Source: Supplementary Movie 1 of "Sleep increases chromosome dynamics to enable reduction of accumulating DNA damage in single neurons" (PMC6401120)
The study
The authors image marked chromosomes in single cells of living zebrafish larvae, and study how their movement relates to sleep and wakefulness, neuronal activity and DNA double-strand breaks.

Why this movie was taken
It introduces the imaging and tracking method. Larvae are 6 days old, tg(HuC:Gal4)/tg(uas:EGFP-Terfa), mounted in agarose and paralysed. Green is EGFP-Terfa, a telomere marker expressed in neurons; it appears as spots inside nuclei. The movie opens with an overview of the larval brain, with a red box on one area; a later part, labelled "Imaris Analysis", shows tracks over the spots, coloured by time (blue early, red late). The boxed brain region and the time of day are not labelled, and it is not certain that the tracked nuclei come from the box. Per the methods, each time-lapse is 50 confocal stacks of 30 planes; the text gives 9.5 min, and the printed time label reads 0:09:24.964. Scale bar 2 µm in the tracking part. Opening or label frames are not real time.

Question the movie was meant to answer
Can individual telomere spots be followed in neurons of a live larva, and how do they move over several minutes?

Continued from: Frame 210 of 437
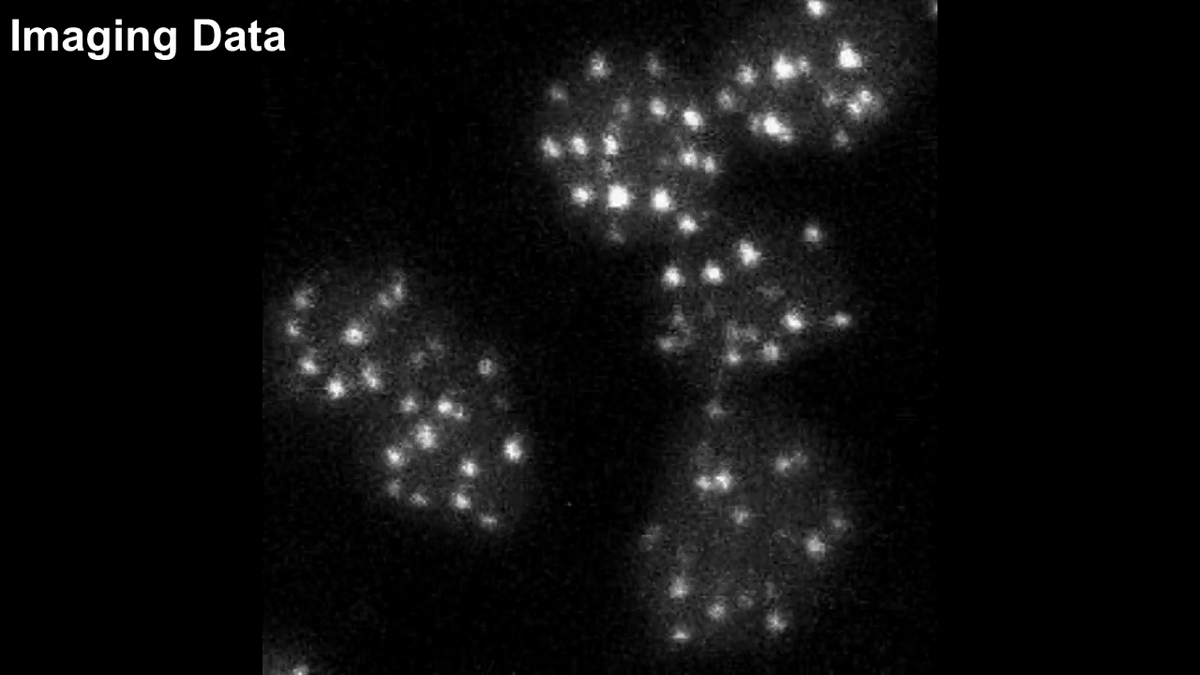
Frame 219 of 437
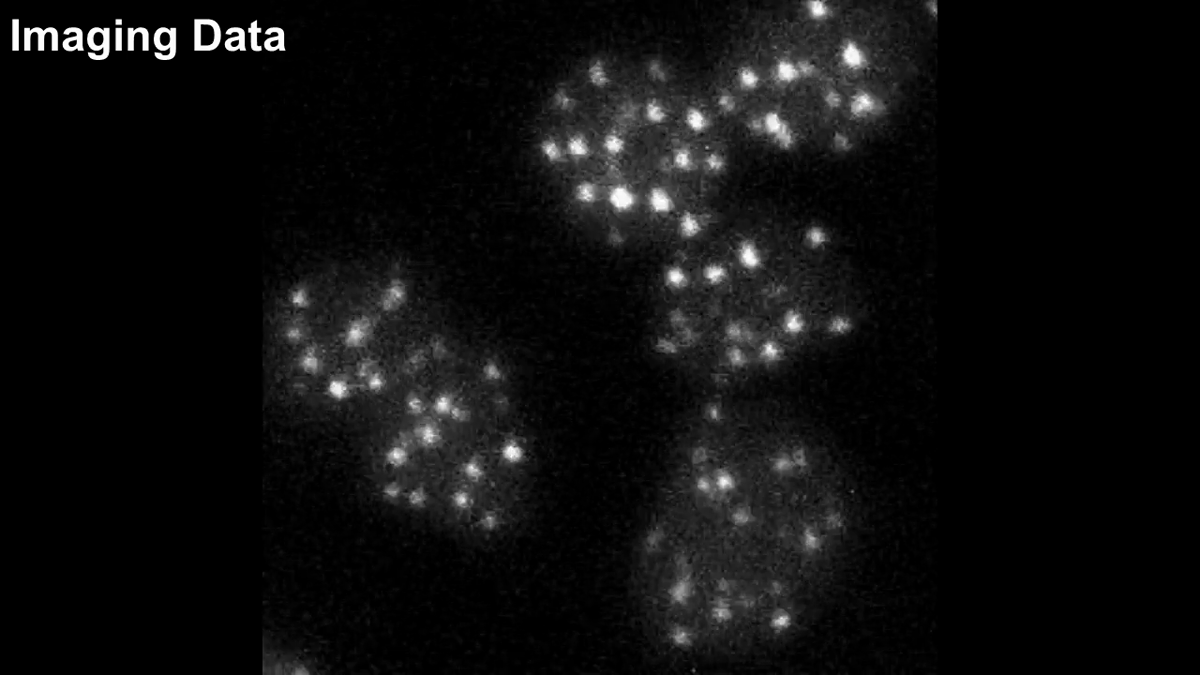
Telomeres along the upper margin of the round nucleus step inward first, while its lower bright row stays almost still, so the nucleus is probably deforming slightly or tilting; simple drift would carry both edges together. In the following step, the telomere pair on its right flank spreads clearly apart. Its members move in opposite directions, which suggests largely independent motion of two tethered chromosome ends on top of any whole-nucleus change.

In the upper-right nucleus, the far-flank signals that had loosened gather again into one brighter spot, making that loosening look like another reversible fluctuation. Its elongated lower signal becomes two-lobed and swings to a steeper angle, so it probably holds at least two telomeres. The pair in the upper left-hand nucleus merges into one elongated signal, while a close pair at the lower edge of the same nucleus spreads. No telomere leaves its neighbourhood, but these brief mergers remain where individual identities are hardest to keep.

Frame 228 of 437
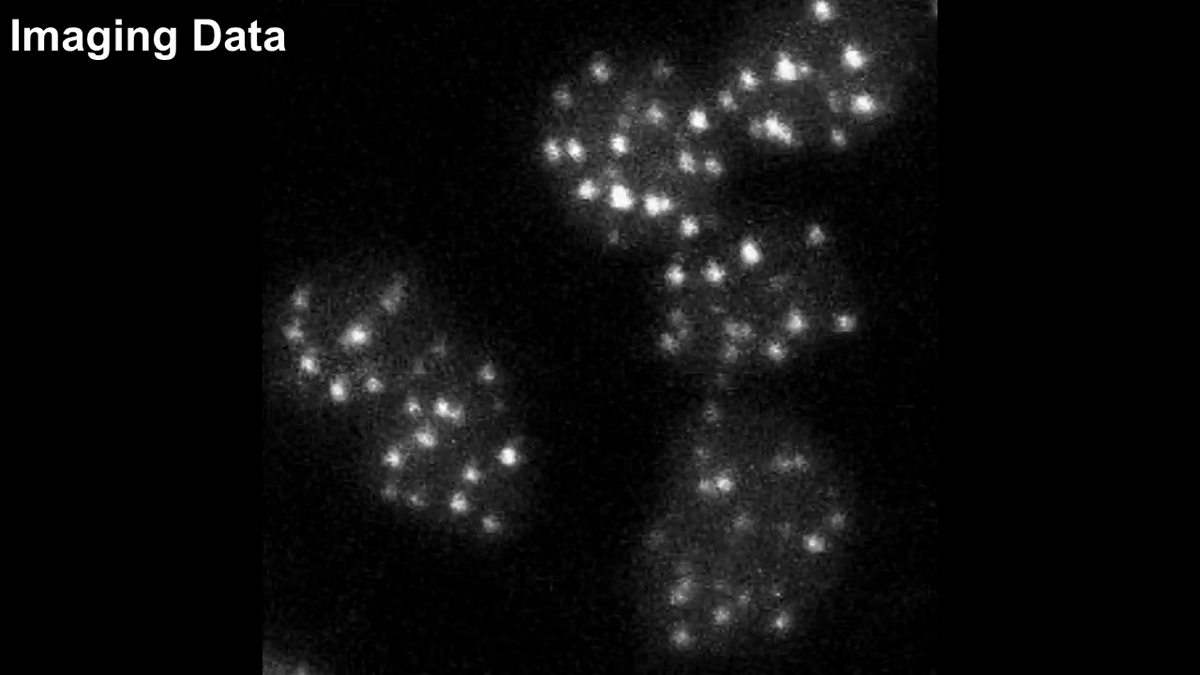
Chromosome ends on the right flank of the round nucleus draw back together after spreading apart in my last note, as expected if each is elastically tethered and wanders about a preferred position. The pair on its left flank also closes slightly. At the same time a bright telomere signal in its lower row lengthens, then becomes two-lobed, so it probably holds at least two chromosome ends. One upper telomere moves back outward, making the earlier inward step look reversible too.

Local rearrangement continues elsewhere. In the nucleus below, two lower telomeres spread apart, while in the lower left-hand nucleus a close pair condenses into one elongated signal. In the upper-right nucleus, the elongated lower signal swings back to a shallower angle, and a faint neighbour appears beside it, probably by separating from it or moving in depth.

Most telomeres in the lower left-hand nucleus also shift slightly downward together, unlike the nuclei across the gap, which suggests small nuclear movement or uneven tissue deformation.

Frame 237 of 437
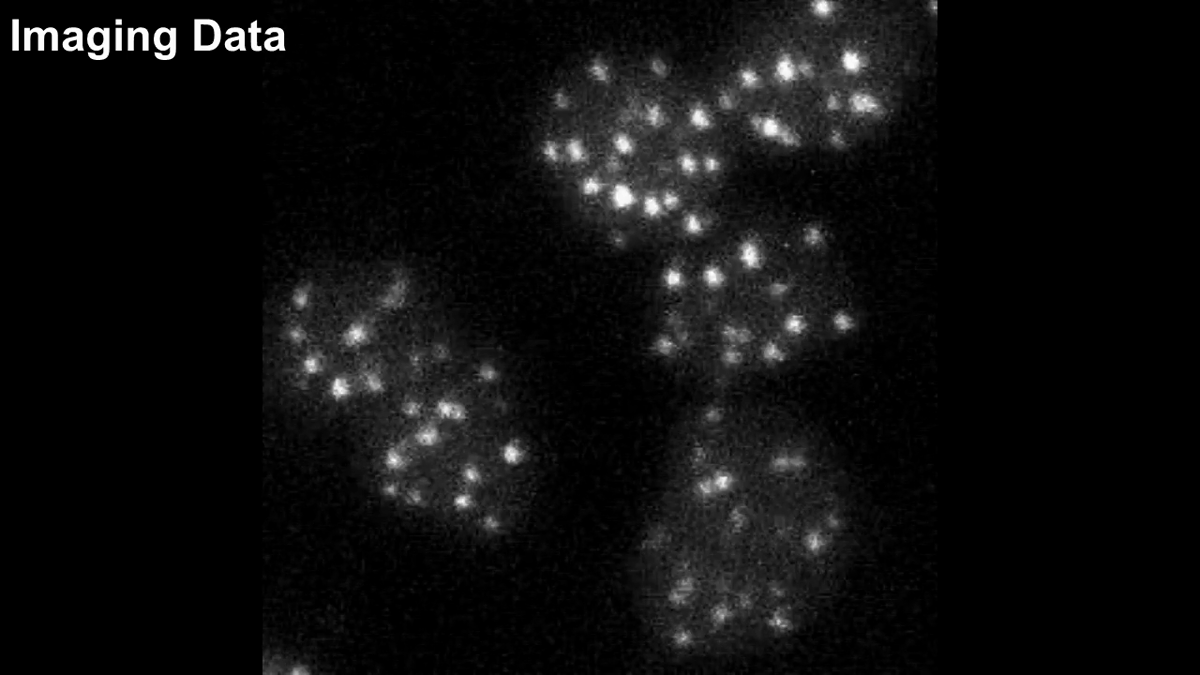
Chromosome ends in these neurons take essentially one sampled step, probably about 11 seconds between stacks, and the clearest is in the round nucleus. Its two-lobed signal in the lower row splits into a brighter and a dimmer spot. The bright neighbour beside it hardly moves, so local chromatin motion, not drift, separates them. This supports my reading that the signal held at least two telomeres, or telomere clusters.

In the upper-right nucleus, the far-flank signal that had gathered into one bright spot broadens and loosens again, as repeated wandering of tethered ends would produce, though movement in depth could contribute. In the nucleus below the round one, a telomere at the left margin steps slightly outward while a faint interior one brightens, probably by moving in depth.

Several telomeres in the lower left-hand nucleus shift together toward the gap, some rising slightly, so its earlier downward movement did not continue. Most bright spots remain matchable across this step.

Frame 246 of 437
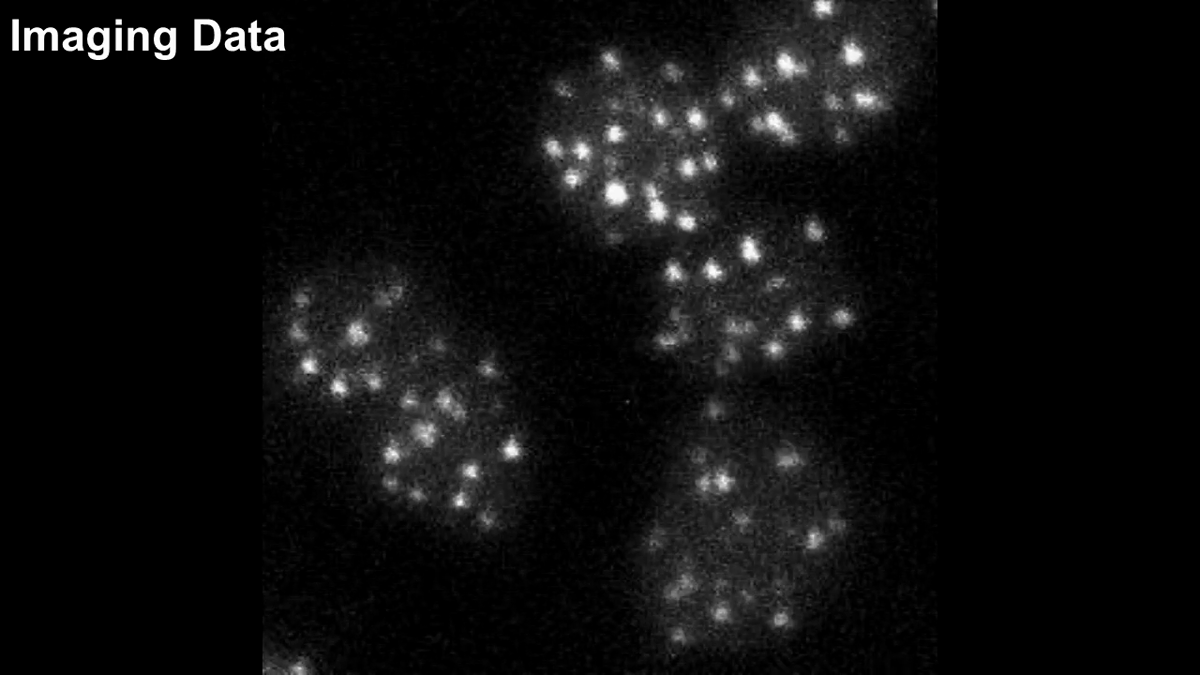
One chromosome end in the round nucleus changes partners in position: the dimmer telomere that had just split from its brighter neighbour in the lower row swings across that neighbour's inner side in two steps, ending in contact with it as one elongated signal. Drift cannot produce this reversal of order, so the two ends probably move on separate chromatin tethers, though they may lie at different depths. Farther along the row, another telomere steps away from the brightest spot both times, toward the left flank.

A small whole-nucleus turn probably contributes, because upper telomeres shift right while much of the lower row shifts left. The nucleus below mainly drifts slightly upward, so this turn is not shared and partly revives the rotation I had doubted, although tilt remains possible.

In the large bottom nucleus, a two-lobed telomere signal condenses into one. In the upper-right nucleus, a dim neighbour emerges beside the elongated lower signal, suggesting a cluster of several ends.

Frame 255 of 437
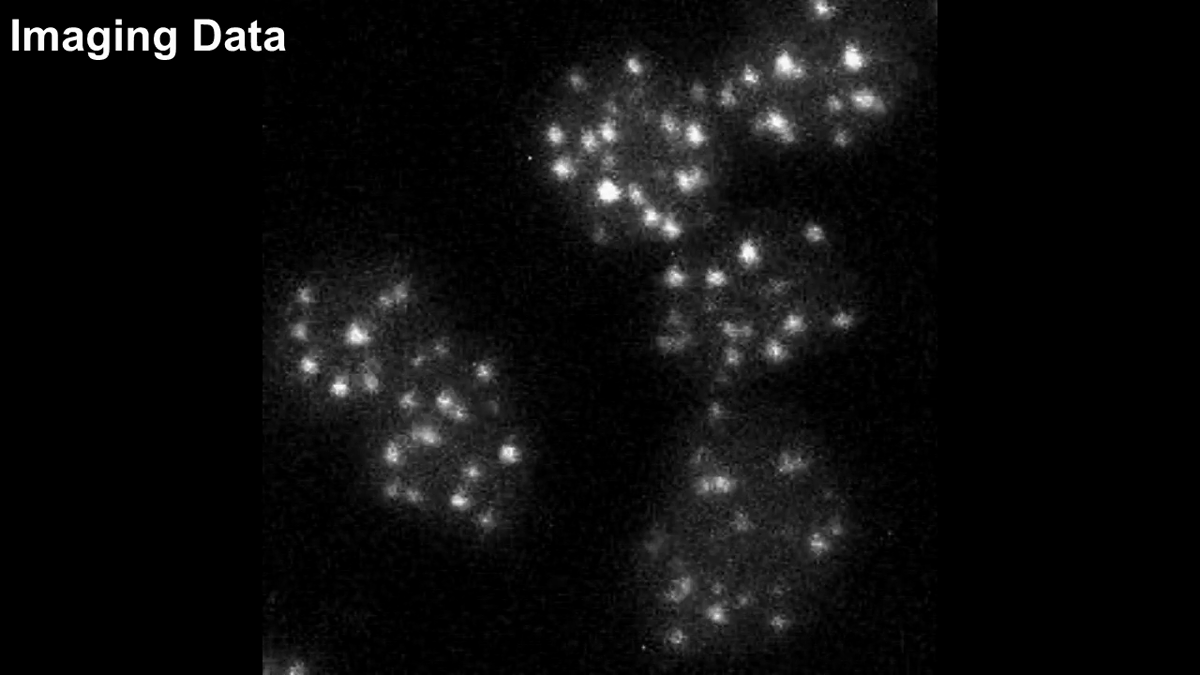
The round nucleus now turns as a unit: over two sampled steps, its upper telomeres move right, its right-flank telomeres descend, its lower row moves left and its left-flank telomeres rise. This closed clockwise pattern, roughly ten degrees or slightly more, gives much stronger support for rotation than my earlier partial evidence, and tilt alone would not readily produce it. Neighbouring nuclei mainly drift slightly downward, so the force is probably local. In other cells, microtubule motors turn nuclei through LINC-complex links, but passive tissue deformation could also contribute here.

Chromosome ends still move within this turning nucleus. The elongated lower-row signal resolves into two again, while the brighter of these draws toward its outer neighbour; the right-flank pair merges only in the second step. Pure rotation would preserve those distances, so local chromatin motion or shifts in depth must contribute. For tracking, uncorrected rotation would exaggerate how far peripheral telomeres wander within the nucleus.

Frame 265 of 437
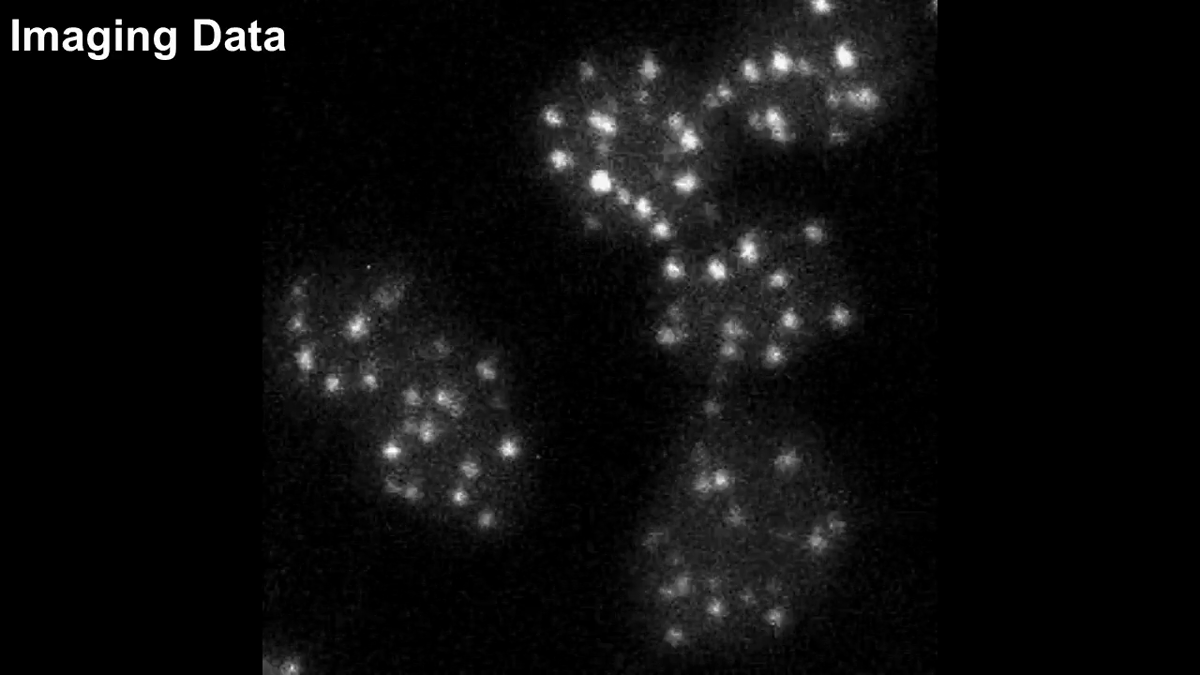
The round nucleus keeps turning in the same clockwise sense, by perhaps another eight degrees over three sampled steps: its upper telomeres move right, its left-flank telomeres rise, its lower row slides left and its right flank descends slightly. Persistence over successive stacks makes a brief fluctuation less likely, while the nucleus below mostly drifts slightly upward, again favouring a local force. Cytoskeletal pulling is plausible but cannot be seen here.

Chromosome ends still rearrange inside the turning nucleus. Two neighbours on its upper left side close gradually into one signal. In the lower row, one telomere that had drawn toward its outer neighbour moves away again, after briefly blending with the dimmer end on its inner side, leaving an evenly spaced chain. Rigid rotation cannot alter such spacing, so tethered chromatin motion probably adds to it.

In the nucleus below, a faint interior telomere becomes a distinct spot, probably by moving in depth or condensing from a loose cluster.

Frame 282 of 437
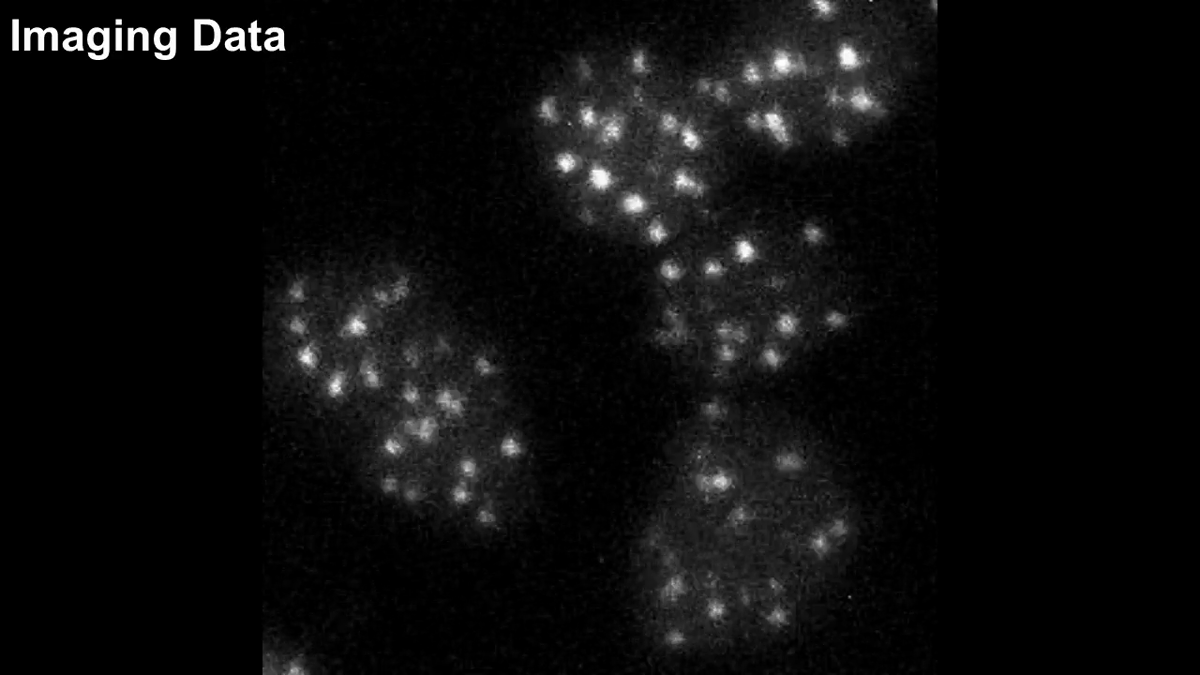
The round nucleus stops turning steadily: it makes one more clockwise step of perhaps 3 degrees, then swings back by a similar amount or slightly more, with its upper telomeres returning left, one left-flank telomere rising and its neighbour descending slightly. The nucleus also shifts left by about 0.1 µm relative to the others, so not all of that leftward motion is rotation. The force behind the earlier turn has probably eased or met elastic resistance, leaving mostly local motion.

Within it, chromosome ends rearrange over four sampled steps. The upper-left pair that had closed into one signal reopens steadily, confirming another reversible overlap. In the lower row, the dim end approaches its outer neighbour, touches it, then blends with it into one bright spot that lasts to the end of the interval, breaking up the even chain. The right-flank signal lengthens and becomes two-lobed.

In the nucleus below, an interior telomere fades sharply and a left-margin one becomes diffuse while a bright upper telomere persists. Such selective loss argues against uniform bleaching as the sole cause and suggests movement in depth or loosening of a cluster, with noise contributing. A tracker could lose these dim ends.

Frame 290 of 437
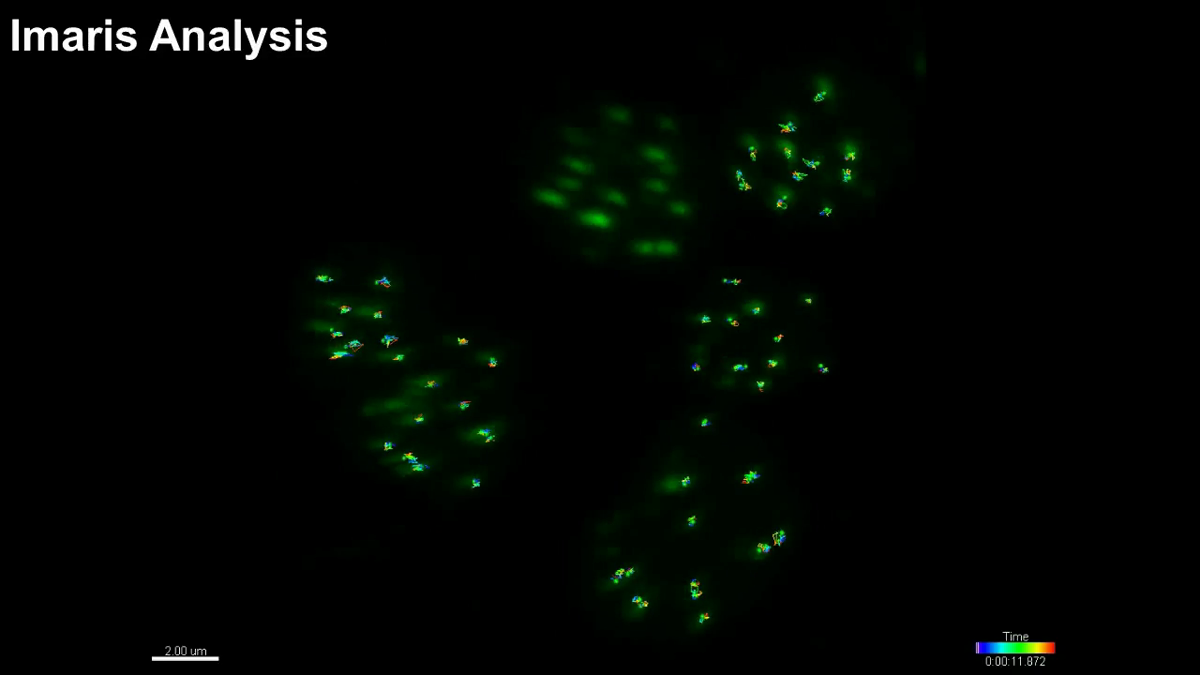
Telomeres in these neurons stay confined over the whole recording: about fifty tracks, some ten per tracked nucleus, are already drawn for all time points, and each is a compact tangle, mostly about 0.2 to 0.5 µm across by the scale bar, in nuclei roughly 4 to 5 µm across. Many cross back over themselves, with early and late positions intermixed, as elastically tethered chromosome ends would do. A few, notably in the upper-right nucleus, separate early from late positions, which could be slow chromatin drift or that nucleus's rocking. These are projected extents, and any drift or rotation correction is not stated.

The neurons have not rearranged. A clock now starts at zero for what is probably the same group, seen obliquely, so the similarly slanted spots are probably depth blur. The first step, 11.9 s, supports my estimate of the stack interval.

The round nucleus has telomeres but no tracks, perhaps because its turning or its close pairs made identities unreliable.

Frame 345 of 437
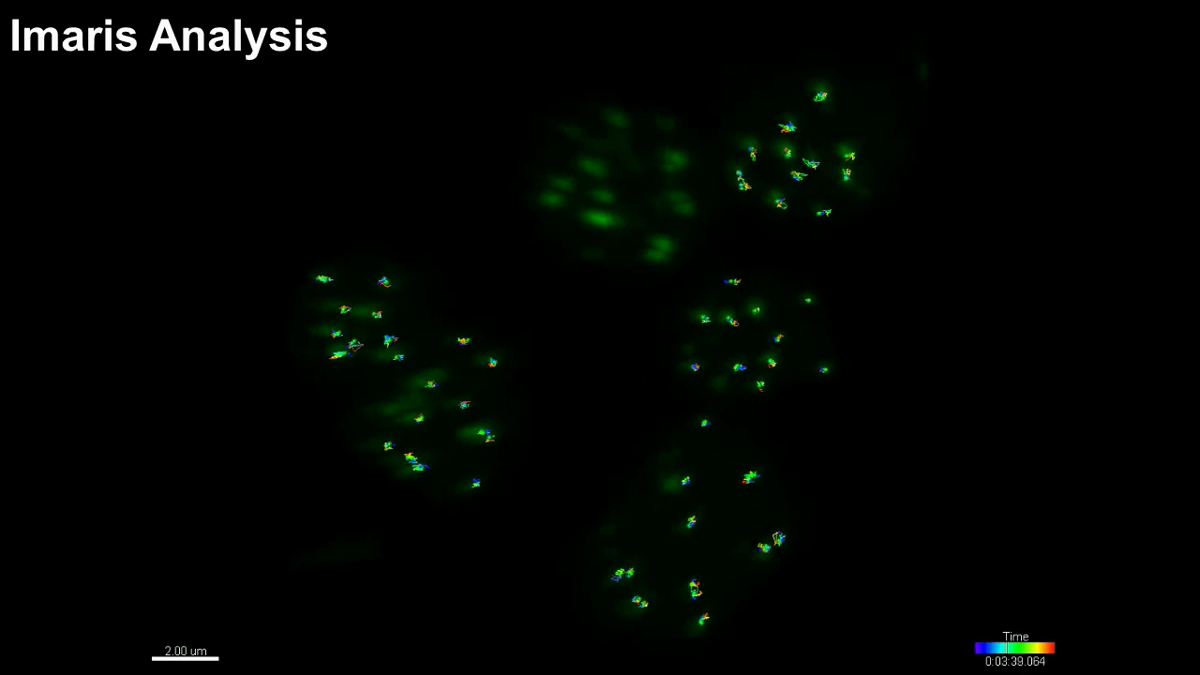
Telomeres in the untracked round nucleus rearrange most over these three and a half minutes, while those in the other five nuclei stay within the small territories outlined by their tracks. In the round nucleus, one upper right-flank spot shifts outward by about half a micrometre, roughly the width of many full tracks elsewhere. The two spots below it converge into one broad signal, and the close pair at the lower right swings stepwise from side-by-side to steeply stacked.

Two spots nearer the upper left and centre shift in opposite directions, while the brightest lower one hardly moves. Since neighbouring nuclei stay put, sample drift cannot explain this; the upward drift of the close-up is largely absent here, so it was probably removed. A simple turn does not fit either, because the displacements share no common sense of rotation, so tethered chromatin motion with some deformation or tilt is likelier. From about 1 min 20 s the steps match those at the start of the close-up, so this is probably the same recording, which the close-up joined late. Merging spots remain a plausible reason for excluding this nucleus.

Its upper telomeres also dim, perhaps through movement in depth or bleaching. The fixed tracks themselves add no new evidence.

